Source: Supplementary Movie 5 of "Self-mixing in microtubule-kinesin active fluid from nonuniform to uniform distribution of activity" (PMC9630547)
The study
The authors work with a cell-free fluid of microtubules (bovine brain tubulin), a bundling agent (polyethylene glycol) and kinesin motor clusters (Drosophila kinesin made in E. coli) that slide microtubules using ATP. The ATP is caged, so motors can use it only where UV light has released it. They study mixing when activity starts out uneven.

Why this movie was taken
It tests a checkerboard starting pattern, with half the fluid exposed, instead of one exposed side. Caged ATP and caged fluorescein are both in the fluid; the caption gives patterned UV from 00:00:12 to 00:01:06. Left: uncaged fluorescein dye (magenta). Middle: microtubules (cyan). Right: apparently the two overlaid. A checkerboard is already visible at 00:00:00; why it precedes the stated UV start is not explained. How the microtubules were labelled here is unclear. Clock is hour:minute:second, 00:00:00 to 00:14:57, about 3 s per frame. Scale bar 1 mm.

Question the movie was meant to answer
After patterned UV exposure, how do the dye distribution and the microtubule network look over time, inside and outside the exposed squares?

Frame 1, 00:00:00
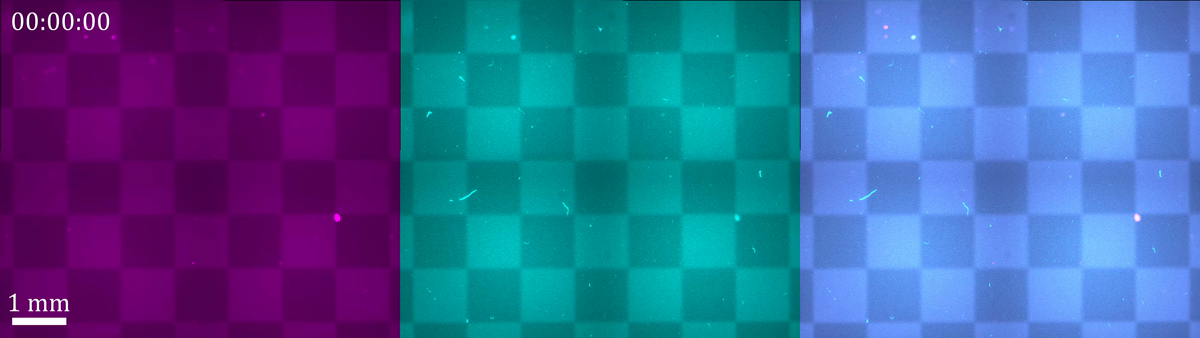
This is a cell-free active fluid that turns chemical fuel into flow. Polyethylene glycol crowds the microtubules into bundles by depletion, and kinesin clusters bridge neighbouring filaments. In related work, clusters given ATP walk on both filaments and slide antiparallel microtubules apart, so bundles extend, buckle, break and re-form, stirring the fluid around them. Here the ATP is caged, so the motors should lack fuel wherever UV has not reached. UV also uncages fluorescein, which marks the exposed fluid and then serves as a passive tracer of mixing. The test is whether active squares stay confined, or whether ATP spreads, wakes their neighbours and erases the pattern.

For now the network looks quiescent and nearly featureless: the microtubule signal is smooth within each roughly 1 mm square, with only a few isolated bright threads and specks, probably stray bundles or aggregates. One frame cannot show whether anything moves. The sharp checkerboard precedes the stated UV start and appears in both the fluorescein and microtubule channels, so it may be the projected light itself rather than released dye, and it should not be read as microtubules concentrated in the squares. Straight, crisp borders show that no flow has yet distorted the pattern.

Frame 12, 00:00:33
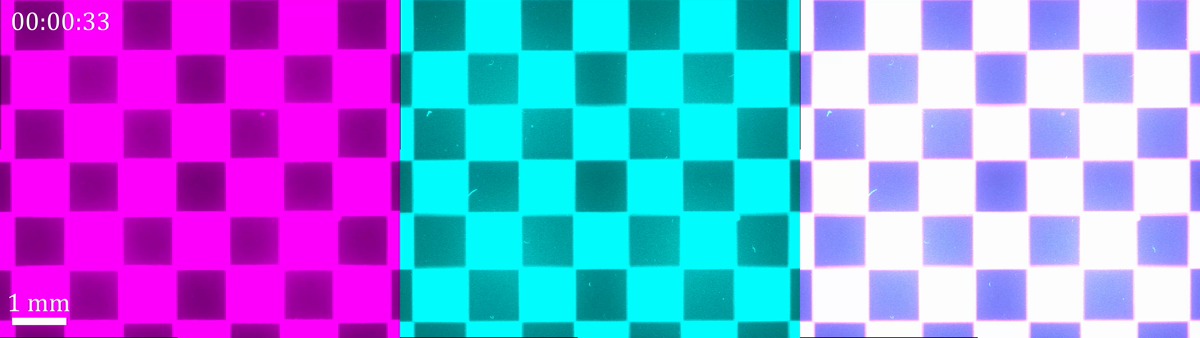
The fluid is now in the middle of its UV exposure, so caged ATP and caged fluorescein should be being released in the exposed squares, giving the kinesin clusters there their first fuel. Those squares are the same ones that were faintly brighter at the start. They are now saturated in both channels, probably largely from the UV light itself or fluorescence it excites, so neither dye release nor bundle sliding can be read inside them.

The unexposed squares still look passive: the thread and specks visible there hold their positions from 00:00:21 to 00:00:33, as expected if the motors lack ATP. Their signal is higher than before exposure, especially toward their edges, but steady over those 12 s, which fits scattered light better than dye accumulating by diffusion. That stray light could release a little ATP there too, though no motion shows it. Borders remain straight, so no visible flow has carried material across them.

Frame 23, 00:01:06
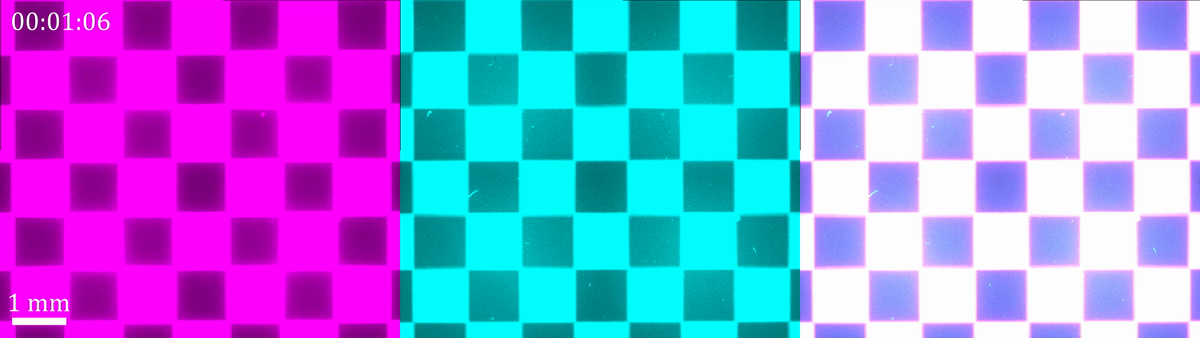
The exposed squares are reaching the end of their UV dose, so by now they should hold most of the ATP they will get. They remain saturated in both channels, which still hides any bundle sliding inside them. The unexposed network stays passive: the curved thread and the specks keep their places and shapes over these 33 s.

The one small change is at the borders. The unexposed squares have slightly softer, narrower outlines in the dye channel, and the dye fringe around them is clearer in the overlay, while the microtubule outlines hardly shift. Freed fluorescein is probably beginning to diffuse out of the exposed fluid, although more dye combined with scattered light at a saturated edge would look similar. The borders stay straight, favouring diffusion over stirring. ATP, also a small molecule, could be leaking across in the same way, but no microtubule motion yet shows motors waking next door.

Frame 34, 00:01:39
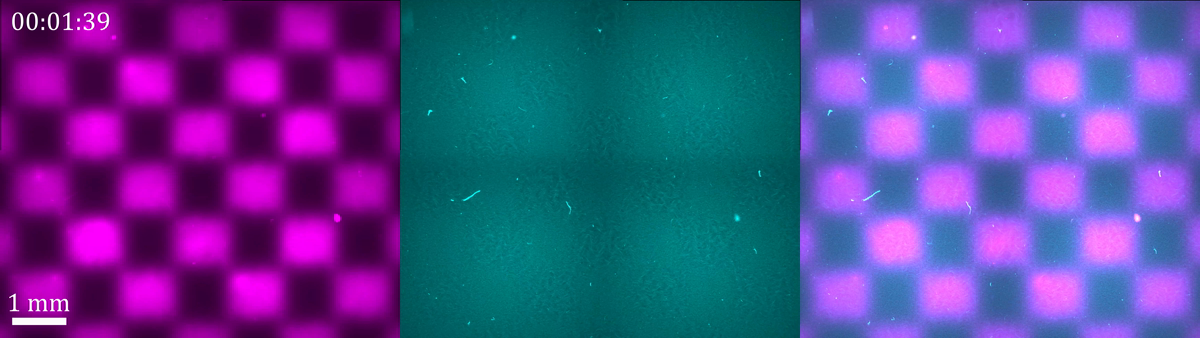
With the UV off, the exposed squares show what the light left behind: freed fluorescein holds the checkerboard, while microtubules lie across exposed and unexposed fluid alike. The microtubule checkerboard has vanished, confirming that it was mostly light. The raised signal in unexposed squares has gone too, supporting scatter; the remaining dim cross is probably uneven illumination of stitched fields.

The network is probably just waking where ATP was released. Fine, wavy mottling marks the exposed squares and sharpens from 00:01:27 to 00:01:39, while unexposed squares look smoother. This fits kinesin clusters starting to slide and bend bundles, although texture alone does not prove motor activity. Large threads hold their places, so no strong flow has developed.

Dye borders are now broad and corners rounded, without folds or plumes. Diffusion fits: a small dye in water spreads about 0.2 mm in a minute. ATP is probably crossing the borders similarly, unseen.

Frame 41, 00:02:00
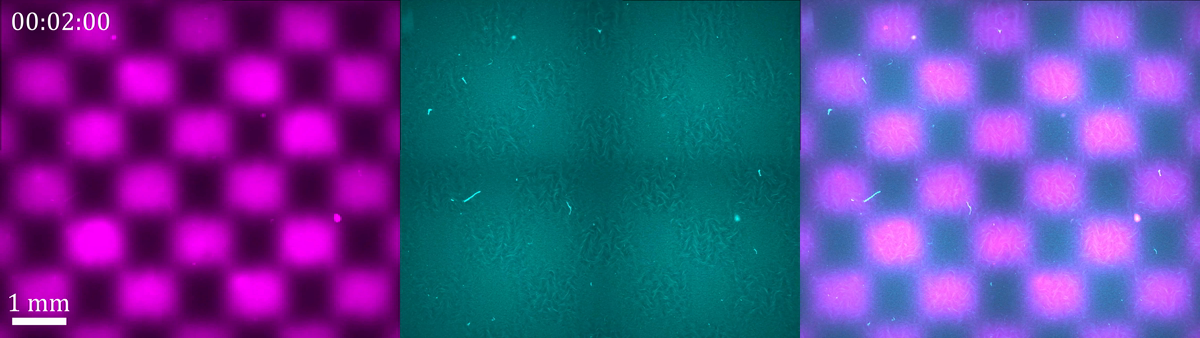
The network inside the exposed squares is now buckling, which strengthens the earlier suspicion that its motors have woken. The faint mottling has grown steadily over these 21 s into coarser, higher-contrast ripples, and these patches repeat the dye checkerboard while the microtubules between them stay smooth. Depletion bundling alone should roughen the network everywhere, and UV damage should not keep developing after the light is off, so ATP-driven sliding is the better explanation. Kinesin clusters are probably extending the bundles until they bend out of line under compression. Within several squares the ripples run roughly parallel, as expected if the bundles began partly aligned, perhaps from loading the sample.

The bending is still local: large threads and specks keep their places, and dye borders soften only slightly, without folds. Motor work is therefore rearranging bundles but not yet stirring the fluid over millimetres. ATP diffusing outward has not visibly roused the centres of the unexposed squares.

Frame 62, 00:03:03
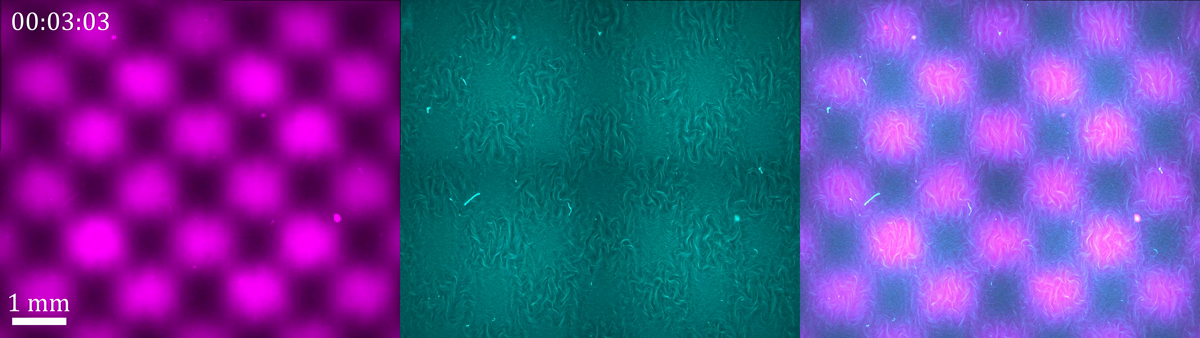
The kinesin clusters are now driving the exposed network through a full bending instability. Over this minute the fine ripples have grown steadily into thick, bright, sinuous bands, typically 0.15-0.25 mm apart. Sliding probably lengthens the bundles faster than the surrounding network can make room, so they buckle and gather into folds. The folds now lie along nearly the same direction in almost every exposed square, as expected if loading aligned the whole network: in other work, aligned networks of this kind bend perpendicular to their initial alignment (PMC9617906). A bright band may be many bundles folded together, perhaps partly out of the focal plane, rather than new polymer. Rising contrast shows that motors are still spending ATP almost two minutes after the light went off.

The rippled patches now reach into the softened borders and nearly meet at the corners, while the centres of unexposed squares stay smooth. ATP diffusing outward has probably woken the nearest motors, although active bundles pushing outward could also widen the patches. Dye has spread further into the unexposed squares as a smooth gradient, without plumes, and the large threads and specks have barely moved. Diffusion therefore still dominates mixing at the scale of a square.

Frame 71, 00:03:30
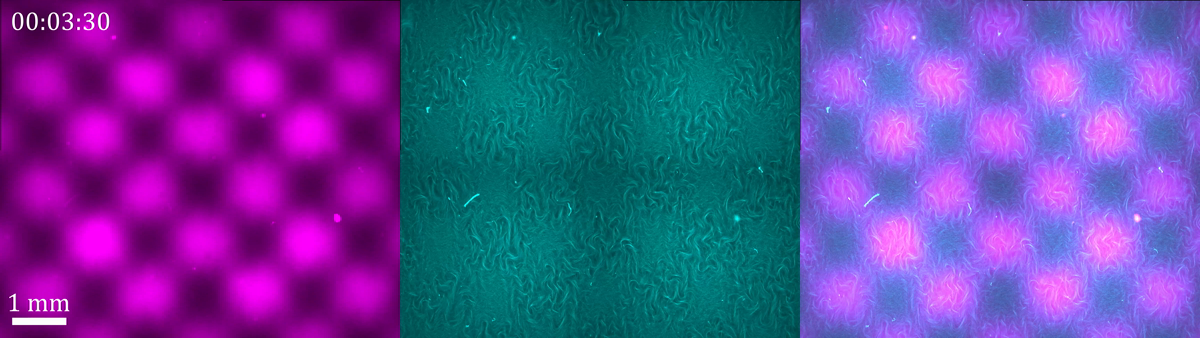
The active network is still buckling, and its reach is growing: the folded bands in the exposed squares stay thick and sinuous, while finer streaks extend further into the borders, so the smooth centres of the unexposed squares look smaller. Bundle contrast at those centres has begun to climb, by about a third in these 27 s, although it is still well below half of that in the exposed squares.

Small molecules are arriving there at the same time. The dye at the unexposed centres rises by roughly a tenth and the checkerboard loses about a tenth of its contrast, smoothly and without folds or plumes. ATP is therefore probably diffusing in alongside the dye and waking motors as it comes. In other work, kinesin steps at a sizeable fraction of its top speed with tens of micromolar ATP, so even a dilute fringe could start them, and bending would then take time to become visible. Bundles extending outward from the exposed squares could also contribute.

The large threads and specks still hardly move. Motors are folding the network locally, and dye transport between squares still looks diffusive.

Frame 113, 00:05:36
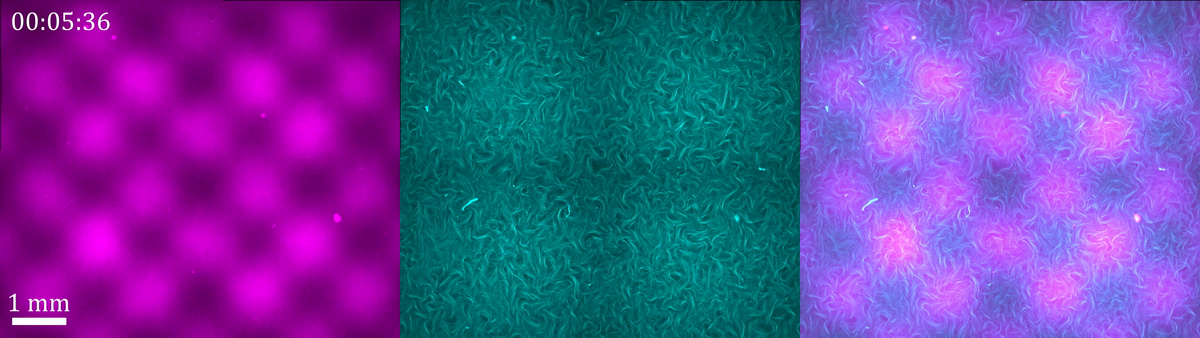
Bundling has now spread across the whole network, but the activity is far from even. Over these two minutes the smooth centres of the unexposed squares have filled with curved bundles, raising their bundle contrast to about two thirds of that in the exposed squares. ATP diffusing in has probably woken the motors there, because the texture arises across entire squares while the dye arrives as a smooth gradient.

Movement still follows the checkerboard. Within the last 66 s the exposed squares replaced nearly their whole bundle pattern, whereas the unexposed squares kept most of theirs and only bent it slowly. Scarcer ATP there is the simplest explanation: in related gels, kinesin lacking ATP acts as a passive cross-linker and stiffens the network (PMC9617906). A direct effect of the UV on the exposed network could also contribute.

In the exposed squares, the long, roughly parallel folds have given way to shorter bundles pointing in many directions. Sliding has probably carried buckling through to breaking and re-forming.

The dye checkerboard has lost more than a third of its contrast over the interval, about a fifth per minute, which diffusion alone could achieve across 1 mm squares. Its patches stay in register, so any stirring remains short-range.

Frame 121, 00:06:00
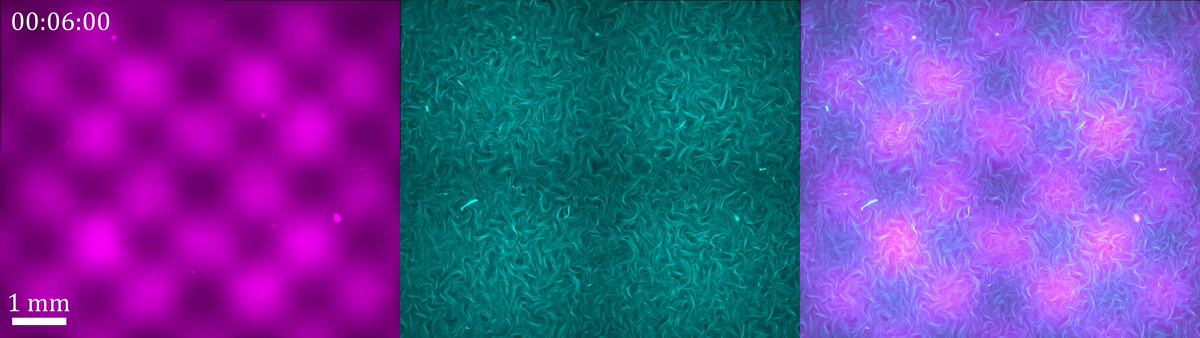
Curved bundles fill exposed and unexposed squares alike, but the motors are working at different rates in the two. Over these 24 s bundles in the exposed squares bend and shift by about 10-15 µm, enough to change their pattern visibly, while those in the unexposed squares move only a few micrometres and keep almost exactly the same shapes. The unexposed network therefore has structure without much motion. It is probably still short of ATP, so that many of its kinesin clusters hold filaments together rather than slide them.

The fluorescein checkerboard loses only about a tenth of its contrast, with its patches still smooth, rounded and in register. Bundle activity has not produced visible folds or plumes in the dye. In the exposed squares, bundles seem to push in so many directions that their flows largely cancel beyond a few bundle lengths, perhaps helped by drag from the chamber walls. Diffusion needs minutes to level 1 mm squares, so it would be expected to do little in this time.

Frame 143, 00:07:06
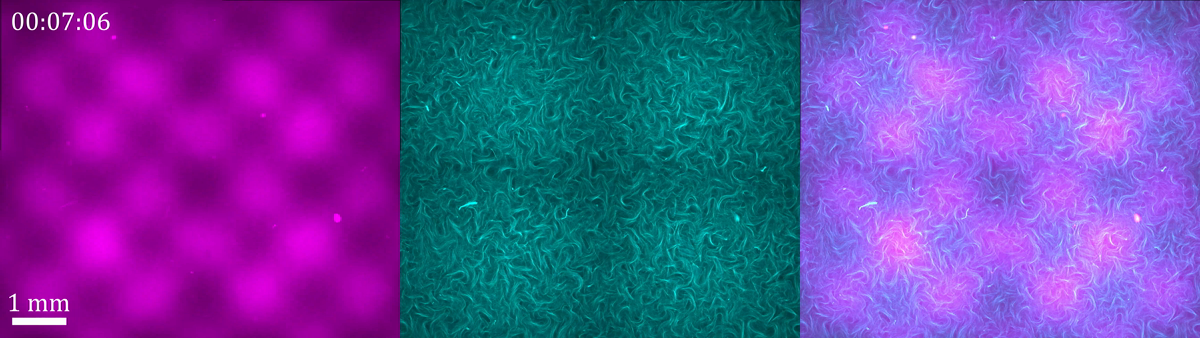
The exposed and unexposed squares now look alike in texture while behaving differently. Over these 66 s the bundles in the unexposed squares have sharpened and brightened, raising their contrast by about a quarter until it nearly equals that in the exposed squares, where it changes little. Kinesin sliding probably keeps drawing filaments into bundles there, while depletion by the polyethylene glycol merges neighbours that meet.

Turnover still marks the old pattern. Exposed squares exchange nearly all of their bundle arrangement in this time, so few of the starting curves survive. Unexposed squares keep most of theirs, with individual bundles tightening or bending in place. Similar-looking bundles therefore do not mean equal motor activity.

The dye checkerboard has faded by about a fifth: unexposed squares are brighter and the gradients shallower, yet the patches stay in register without folds or plumes. That rate is about half of what free diffusion of fluorescein in water would give for 1 mm squares, so the fading needs no help from stirring. ATP is probably evening out similarly, which makes it notable that movement in the unexposed squares has not caught up.

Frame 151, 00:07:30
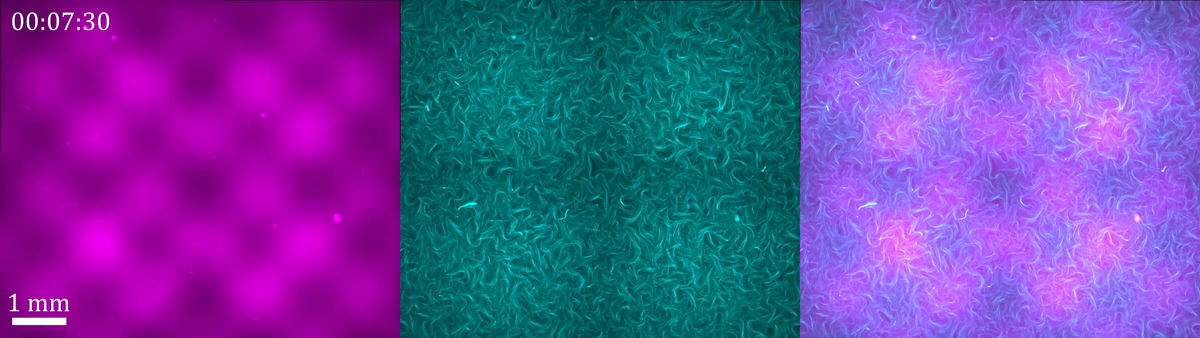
The kinesin-driven network keeps rearranging in the exposed squares without moving material between squares. Over these 24 s their bundles bend into new curves and shift by about 12 µm, whereas bundles in the unexposed squares barely change, moving only about 3 µm. Bundle contrast is now the same in both, so the unexposed squares have built a full network that their motors hardly turn over.

The dye checkerboard stays smooth and in register and loses about a tenth of its contrast. Since 00:01:39 it has fallen to roughly 30%, about a fifth each minute. For squares of this size that corresponds to an effective spreading of nearly 200 µm²/s, about half the value for fluorescein in water. The dye is probably slowed by crowding or transient binding, and with total spreading this slow there is little room for help from stirring. Local bundle motion is therefore a poor millimetre-scale mixer here. If ATP is spreading at a similar rate, the unexposed squares should already hold a good share of it.

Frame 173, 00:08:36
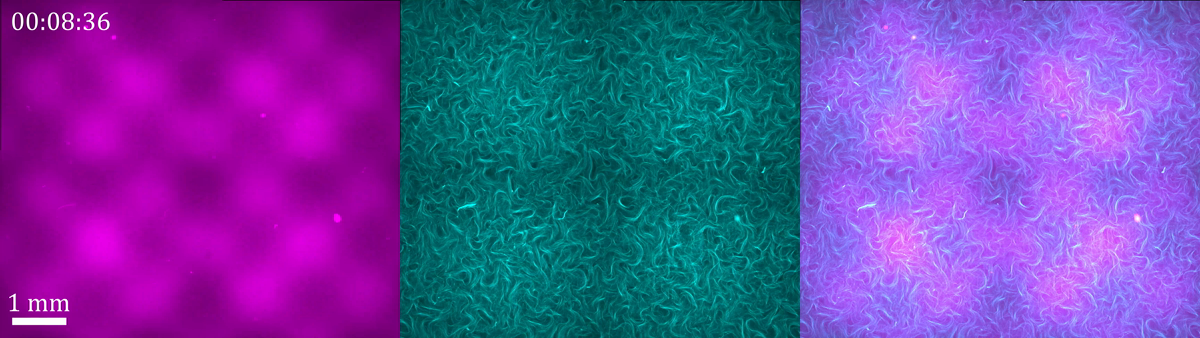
The motors keep remodelling the exposed squares while small molecules steadily even out. Over these 66 s fine bundles in the exposed squares take almost entirely new shapes. In the unexposed squares the larger arches and hooks can be followed throughout, brightening and bending slightly as they go. Those squares now show slightly stronger bundle contrast than the exposed ones. Slow driving may let bundles there merge and thicken without being torn apart again, while fast sliding in the exposed squares keeps breaking them.

The unexposed squares gain more dye and their edges blur further, with no folds or plumes, and the checkerboard loses about a sixth of its contrast. This gradual, in-place levelling fits diffusion, although weak short-range stirring could add to it. Some of the remaining light-dark difference follows the dim cross seen in the microtubules, so uneven illumination exaggerates what is left to the eye.

ATP itself is unseen. The similar texture everywhere cannot be read as equal fuel, because turnover still differs severalfold across the old borders.

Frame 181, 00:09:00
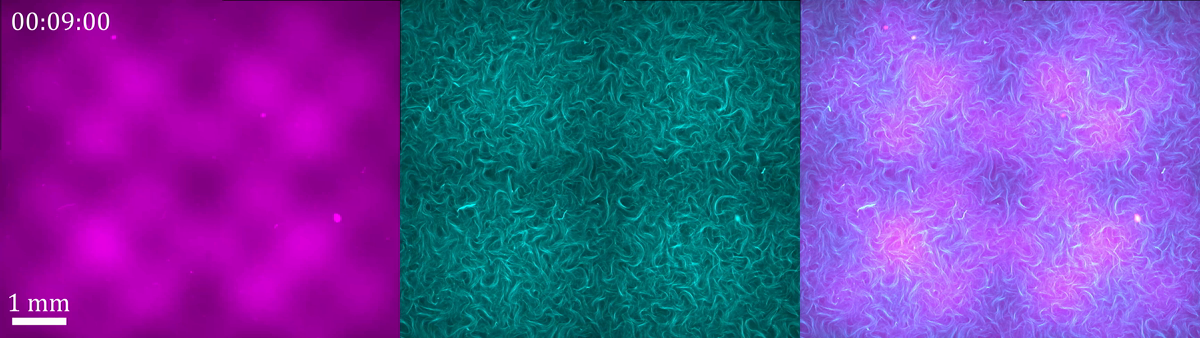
The exposed squares keep up the same local remodelling, and the unexposed squares remain nearly still. Over these 24 s bundles in the exposed squares curve or shift by roughly 12 µm, about 0.5 µm/s, while those in the unexposed squares move only about 3 µm and keep their shapes. Kinesin clusters therefore probably still have ATP nearly eight minutes after the light went off, but something limits them in the unexposed squares. Active fluids of this kind usually include an enzyme system that regenerates ATP, but this movie does not show whether one is acting here.

The dye keeps levelling smoothly. The checkerboard is now down to about a fifth of its contrast at 00:01:39; the movie's compression updates such faint gradients in steps, so short stretches can look frozen when the dye is not.

The fixed specks say little about flow, because aggregates stuck to the chamber wall would stay put in moving fluid. The short bundle displacements and unfolded dye are better evidence that stirring remains short-range.

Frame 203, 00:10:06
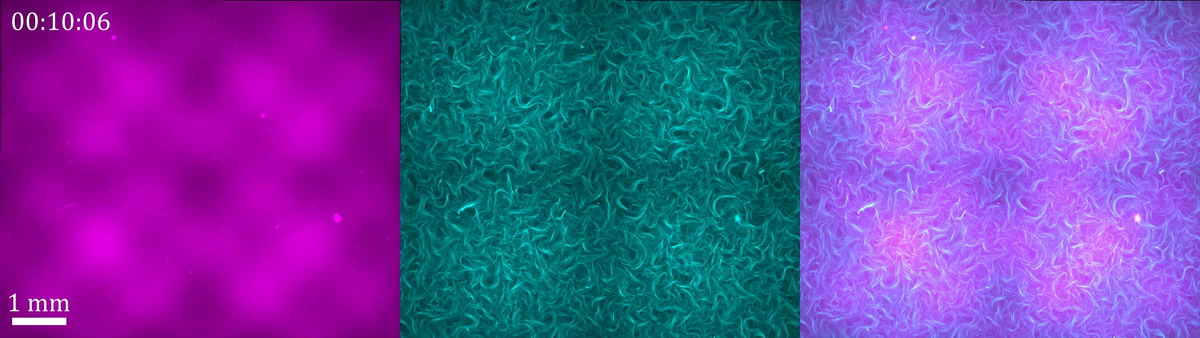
The kinesin-driven network keeps turning over in the exposed squares, with no visible sign of exhausted fuel. Neighbouring moments a few seconds apart look almost identical, yet over the full 66 s the exposed squares exchange most of their bundle pattern. Each arrangement there lasts roughly 45-50 s. Across the old borders the bundles are as numerous and slightly bolder, but they hold their pattern almost unchanged: arches and hooks stay in place and only bend gently. Motors in the unexposed squares are probably still working, only several times more slowly.

The dye appears to level little here, but its faint gradients are refreshed only about every 90 s, and across successive refreshes it keeps losing about a fifth of its contrast each minute. It remains smooth, with its patches in register. Bundle motions much shorter than a square would act like extra diffusion and also leave smooth gradients, so missing folds do not exclude fine stirring. What the movie does argue against is coherent flow carrying fluid from one square to the next.

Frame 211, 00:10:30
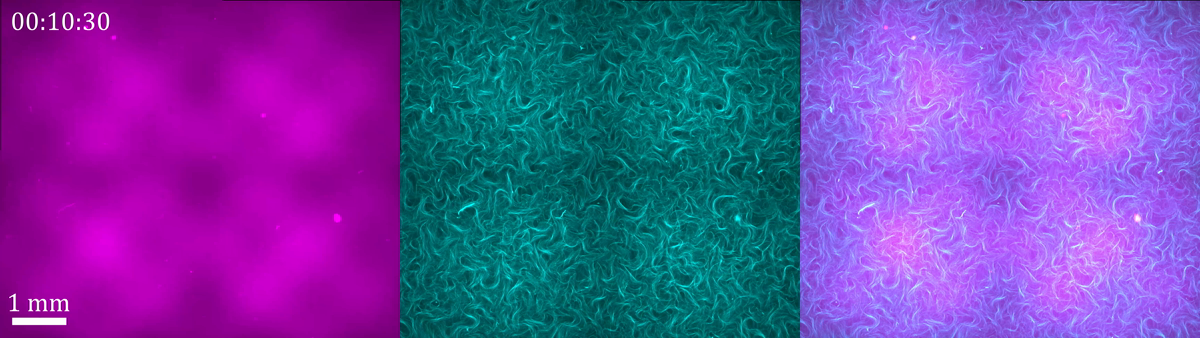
The exposed squares keep their slow turnover, and the unexposed squares scarcely move. Over these 24 s exposed bundles shift by about 13 µm, near 0.5 µm/s, and many change curve, while unexposed bundles shift by about 3 µm and look the same. The exposed motors are far from stalled: in other work a single kinesin steps at up to roughly 0.8 µm/s, so one sliding pair of filaments would move about 20 µm in this time. Light-activated fluids of this kind flow at about 1-2 µm/s (PMC10165807), so even the exposed squares are only modestly driven, perhaps because the released ATP is diluted or partly spent, or because drag from the walls is strong. The unexposed squares are slower still.

The dye checkerboard is fainter, now at about 14% of its contrast at 00:01:39, and still smooth. Small molecules are therefore most of the way to uniform, yet the difference in bundle speed persists, which is hard to explain by a simple, graded shortage of ATP.

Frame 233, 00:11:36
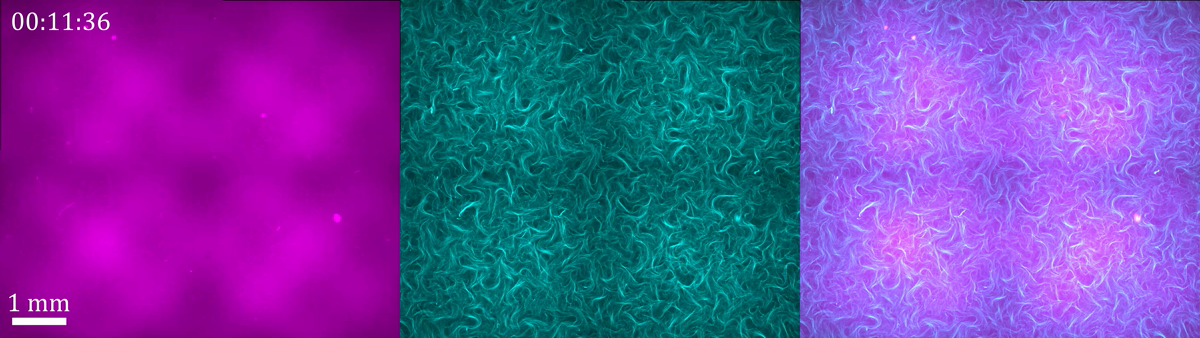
The motors keep remodelling the exposed squares at the same unhurried pace. Over these 66 s the exposed network exchanges most of its bundle pattern, while the unexposed network keeps about nine tenths of its correlation with where it began. Density and texture look much the same across the old borders, so the difference shows only in motion. Kinesin clusters are probably still spending ATP about ten and a half minutes after the light went off, with extension and breakage near balance with merging in the exposed squares.

The dye appears to stop changing here, but that is compression holding faint gradients between refreshes. The checkerboard component itself has fallen by a steady fraction each minute, as diffusion predicts. The broad dim cross is shared with the microtubules and is uneven illumination, but the weak pattern matching the original squares is still real dye.

With the dye this close to uniform, freely diffusing ATP should be close to uniform too. The slow squares may therefore be limited by the network itself: bundles that matured under scarce fuel may be stiffer or more tightly cross-linked, or the UV may have loosened the exposed network.

